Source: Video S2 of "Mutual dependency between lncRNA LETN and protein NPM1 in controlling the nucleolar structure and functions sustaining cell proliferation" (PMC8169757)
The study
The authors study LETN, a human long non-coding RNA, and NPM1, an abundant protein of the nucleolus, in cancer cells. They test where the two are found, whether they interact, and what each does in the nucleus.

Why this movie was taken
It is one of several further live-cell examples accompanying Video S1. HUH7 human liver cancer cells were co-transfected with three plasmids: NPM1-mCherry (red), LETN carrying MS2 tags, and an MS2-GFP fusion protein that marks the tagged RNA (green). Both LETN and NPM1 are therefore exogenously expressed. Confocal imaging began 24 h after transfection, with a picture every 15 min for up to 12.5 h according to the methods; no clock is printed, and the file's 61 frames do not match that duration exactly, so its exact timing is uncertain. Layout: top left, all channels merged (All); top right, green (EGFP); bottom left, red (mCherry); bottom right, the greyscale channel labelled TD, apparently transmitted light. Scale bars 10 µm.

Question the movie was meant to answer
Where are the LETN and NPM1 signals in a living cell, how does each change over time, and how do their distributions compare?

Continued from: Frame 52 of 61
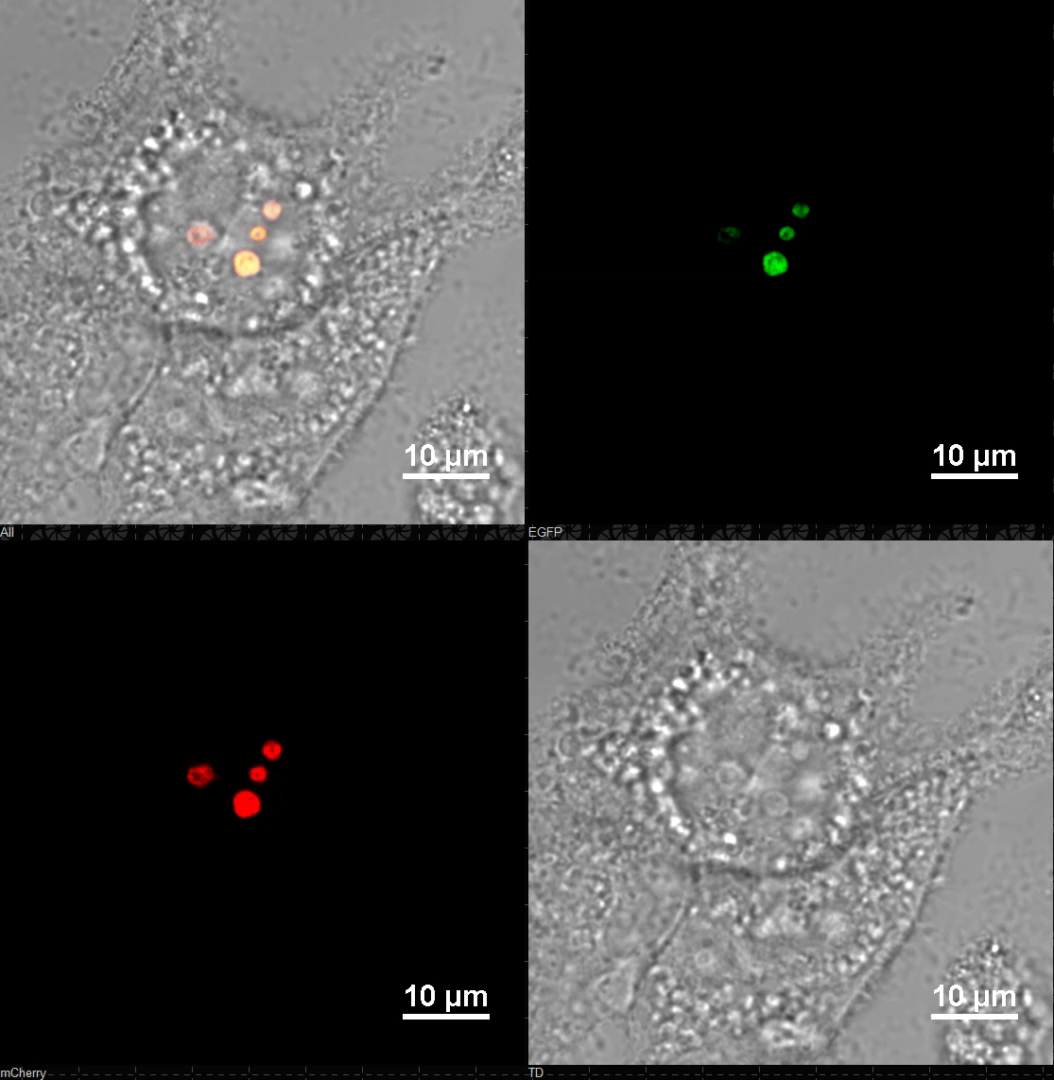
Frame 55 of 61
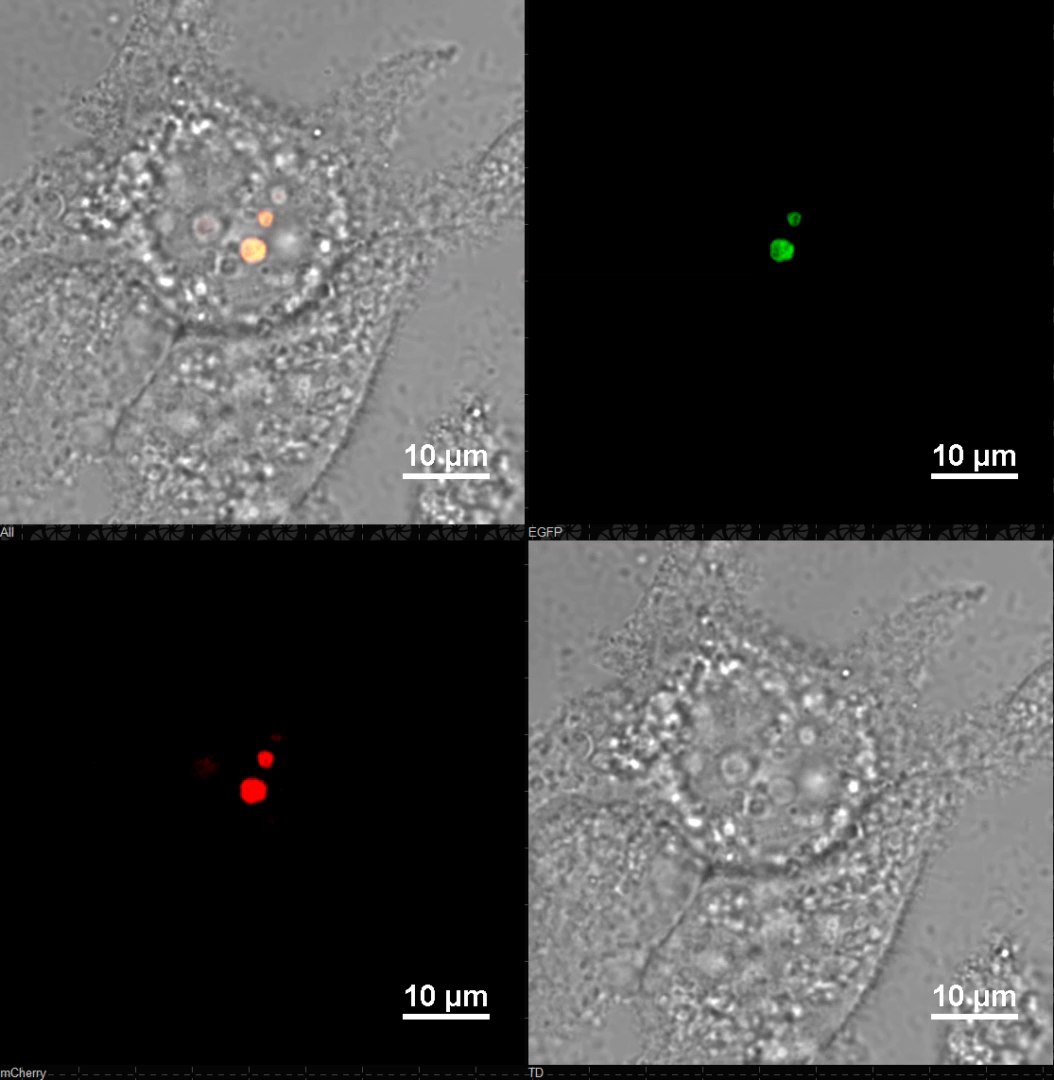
LETN and NPM1 fade together from two nucleoli while staying concentrated in two others, so the nuclei are probably still shifting in depth rather than losing either molecule generally. The large left nucleolus loses visible LETN first, then nearly all its NPM1. The topmost right one dims more slowly, then drops sharply to an NPM1 trace without detectable LETN. Both remain as distinct round bodies in transmitted light, where slight defocus often enhances the outline of a transparent structure; that argues against dissolution but cannot exclude partial loss. The large and middle right nucleoli keep bright LETN, arguing against general bleaching.

The right nucleoli move up together by about 2 µm, the left one by about 1 µm. Meanwhile the boundary with the left neighbour becomes a clear arc, a cell-free gap opens between the left and lower neighbours, and the cell's upper-right projection sharpens to a point. Contacts are still being remodelled, but the movie does not show which forces move the nuclei.

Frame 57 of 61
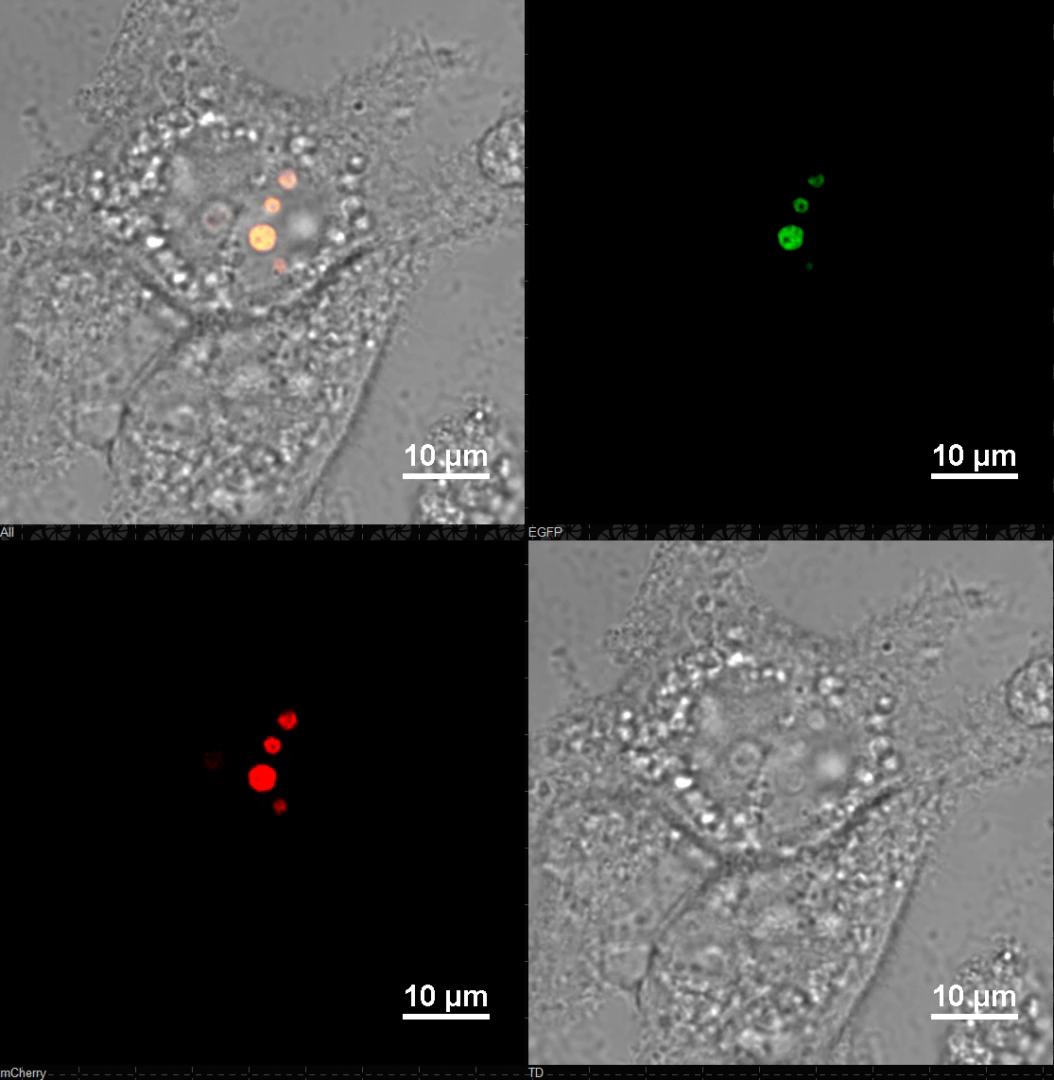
LETN returns with NPM1 to the topmost right nucleolus, so the recent fade there was probably a change of depth, not lasting RNA loss. NPM1 recovers first, with LETN still barely detectable, and then both strengthen clearly; this order fits LETN's dimmer display and need not mean sequential recruitment. The small body beyond the large nucleolus also brightens stepwise in NPM1 and ends with a faint, discrete LETN spot, its best evidence of co-occupancy for some time. Both ends of the right group now gain signal together, so a depth shift or flattening of that nucleus fits better than tilt alone. The large left nucleolus flickers in NPM1 without visible LETN, while its round outline persists.

The middle nucleolus shows a central pocket in both channels. LETN has several gaps in the large one, where saturated NPM1 prevents comparison.

The right nucleoli travel about 2 µm up and away from the granular end, the left one about 1 µm. The upper-right projection loses its sharp tip and becomes ragged, probably through continued edge remodelling.

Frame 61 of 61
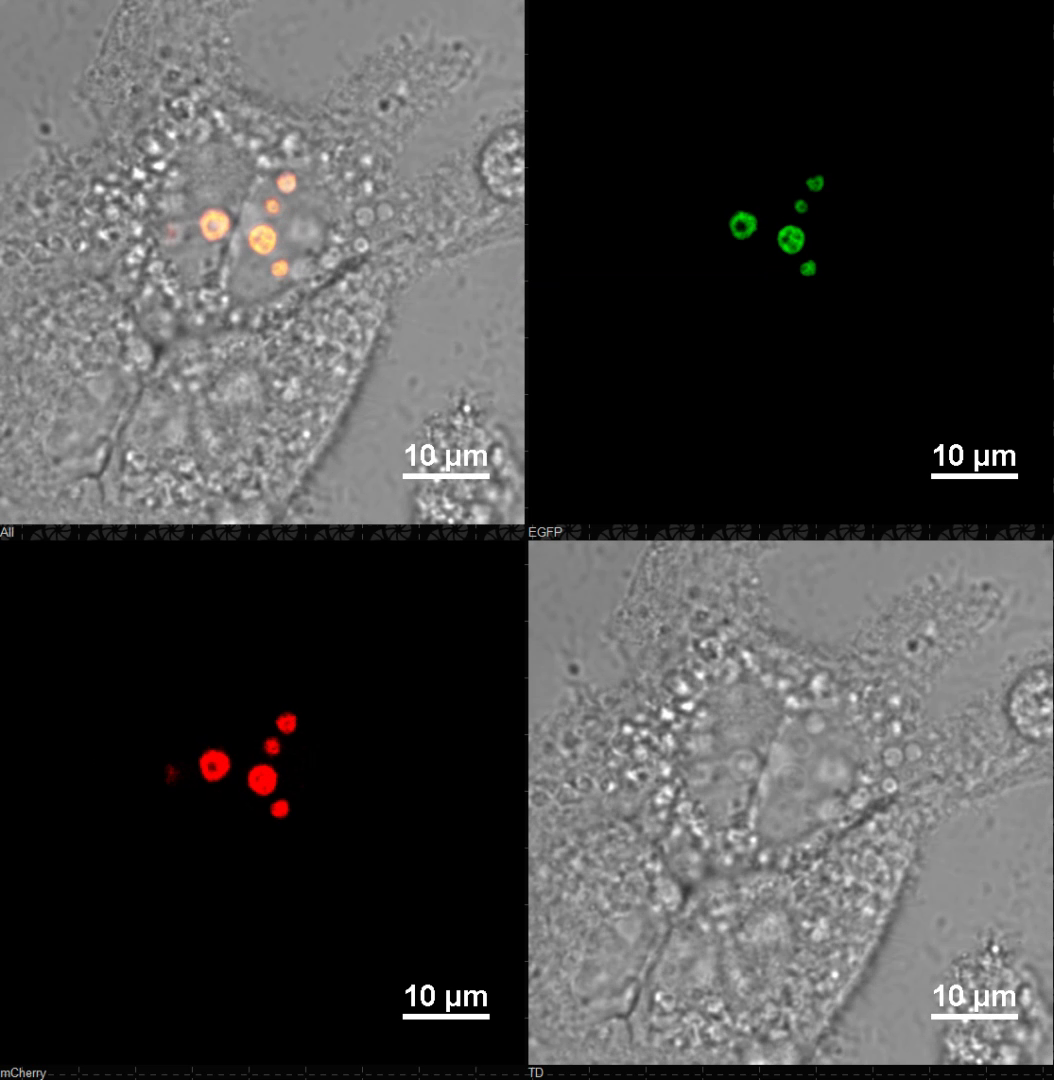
LETN returns with NPM1 to the large left nucleolus, so its near-complete fade was probably a change of depth, not loss of either molecule. NPM1 strengthens first, LETN then becomes visible, and both finish as a bright shell around the same central pocket, which is nearly empty of LETN but keeps some NPM1 signal. The boundary between the nuclei sharpens as this happens, supporting a return to focus. A faint NPM1 body also reappears farther left without visible LETN; its distance of about 5 µm from the large nucleolus fits the lost lower left nucleolus.

The small right body brightens steadily in both and now carries its clearest LETN, confirming the co-occupancy its earlier brief LETN spots suggested. The middle nucleolus shrinks in both, and the topmost briefly dims and recovers. The right group barely moves.

The movie ends with five nucleoli holding both molecules and no convincing lasting separation. Sustained overlap in overexpressing cells fits an interaction, but cannot show binding or what LETN does for NPM1.

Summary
The nucleolus is a membraneless, ribosome-building compartment. In other work, NPM1 helps form its outer granular layer by binding RNA and other proteins (PMC4786410). Here tagged LETN and NPM1-mCherry already share bodies in two adjacent nuclei at frame 1, so the movie shows their persistence, not recruitment. Exact timing is uncertain: at the stated 15 min interval frame 61 would be about 15 h, whereas fitting the file into 12.5 h needs about 12.5 min per frame, putting frames 17, 33 and 49 near 3–4, 7–8 and 10–12 h.

The nuclei shift, turn and probably tilt while their nucleoli keep largely stable arrangements, without visible fusion or division. By frame 17 the cell margins have drawn in. Around frames 29–33 both signals fade in several nucleoli, then return in the large left one by frame 36. It fades again by frame 55 and recovers by frame 61. Persistent outlines in transmitted light make changing depth likelier than dissolution. Neighbour contacts also remodel, possibly adding to forces on the nuclei. At the end, five nucleoli clearly hold both molecules.

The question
The movie answers localisation and comparison clearly, but change over time only partly. LETN and NPM1 concentrate in the same probable nucleoli, with little signal elsewhere at these displays (frames 1, 17, 49 and 61). They move together, with no convincing lasting separation. Dim bodies sometimes show NPM1 without LETN (frame 33), but bodies at a similarly faint NPM1 level have almost no visible LETN in either nucleus and early or late, as a dimmer LETN display would produce. Even the small right body shows LETN whenever its NPM1 is bright (frames 22, 30, 44 and 61). LETN in the large right nucleolus ends roughly a fifth dimmer than midway; focus, bleaching and dilution cannot be separated, and near-saturated NPM1 prevents measuring real gain or loss. One imaged pair of overexpressing nuclei, without a visible MS2-GFP-only control, cannot establish binding, function or endogenous behaviour.

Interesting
First, pockets are depleted of both molecules, and the large left nucleolus ends as a shell around one. LETN there is nearly absent, while NPM1 keeps about half its saturated display level, perhaps from blur. These could be fibrillar regions or nucleolar vacuoles. I am confident of the depletion, not its identity; z-stacks with UBF or fibrillarin markers, plus endogenous LETN FISH, would test it.

Second, nucleoli keep their neighbours while the nuclei move. In the right nucleus, topmost-to-middle spacing stays about 2.5–3.4 µm throughout, and close bodies do not fuse. These labelled nucleoli can fuse, because in another movie of the series (Video S3) two that come into contact merge within about two frames and round up. Chromatin probably keeps the bodies here apart, with moderate confidence; in simulations the chromatin network hinders coalescence (PMC8613291). Three-dimensional tracking with labelled chromatin, before and after loosening it, would test this.

Third, the two nuclei's largest nucleoli approach from about 9 to 6 µm between frames 1 and 61, with reversals, while the boundary between the nuclei changes shape. The line joining them sometimes swings by more than 10° while the right nucleus's own group hardly turns (frames 29–33 and 38–46). Cytoskeletal forces may press or swing the nuclei together; confidence is low because tilt also shortens projected distance. Membrane and lamin labels would distinguish one cell from two and measure nuclear shape; acute myosin or microtubule inhibition would test the forces.

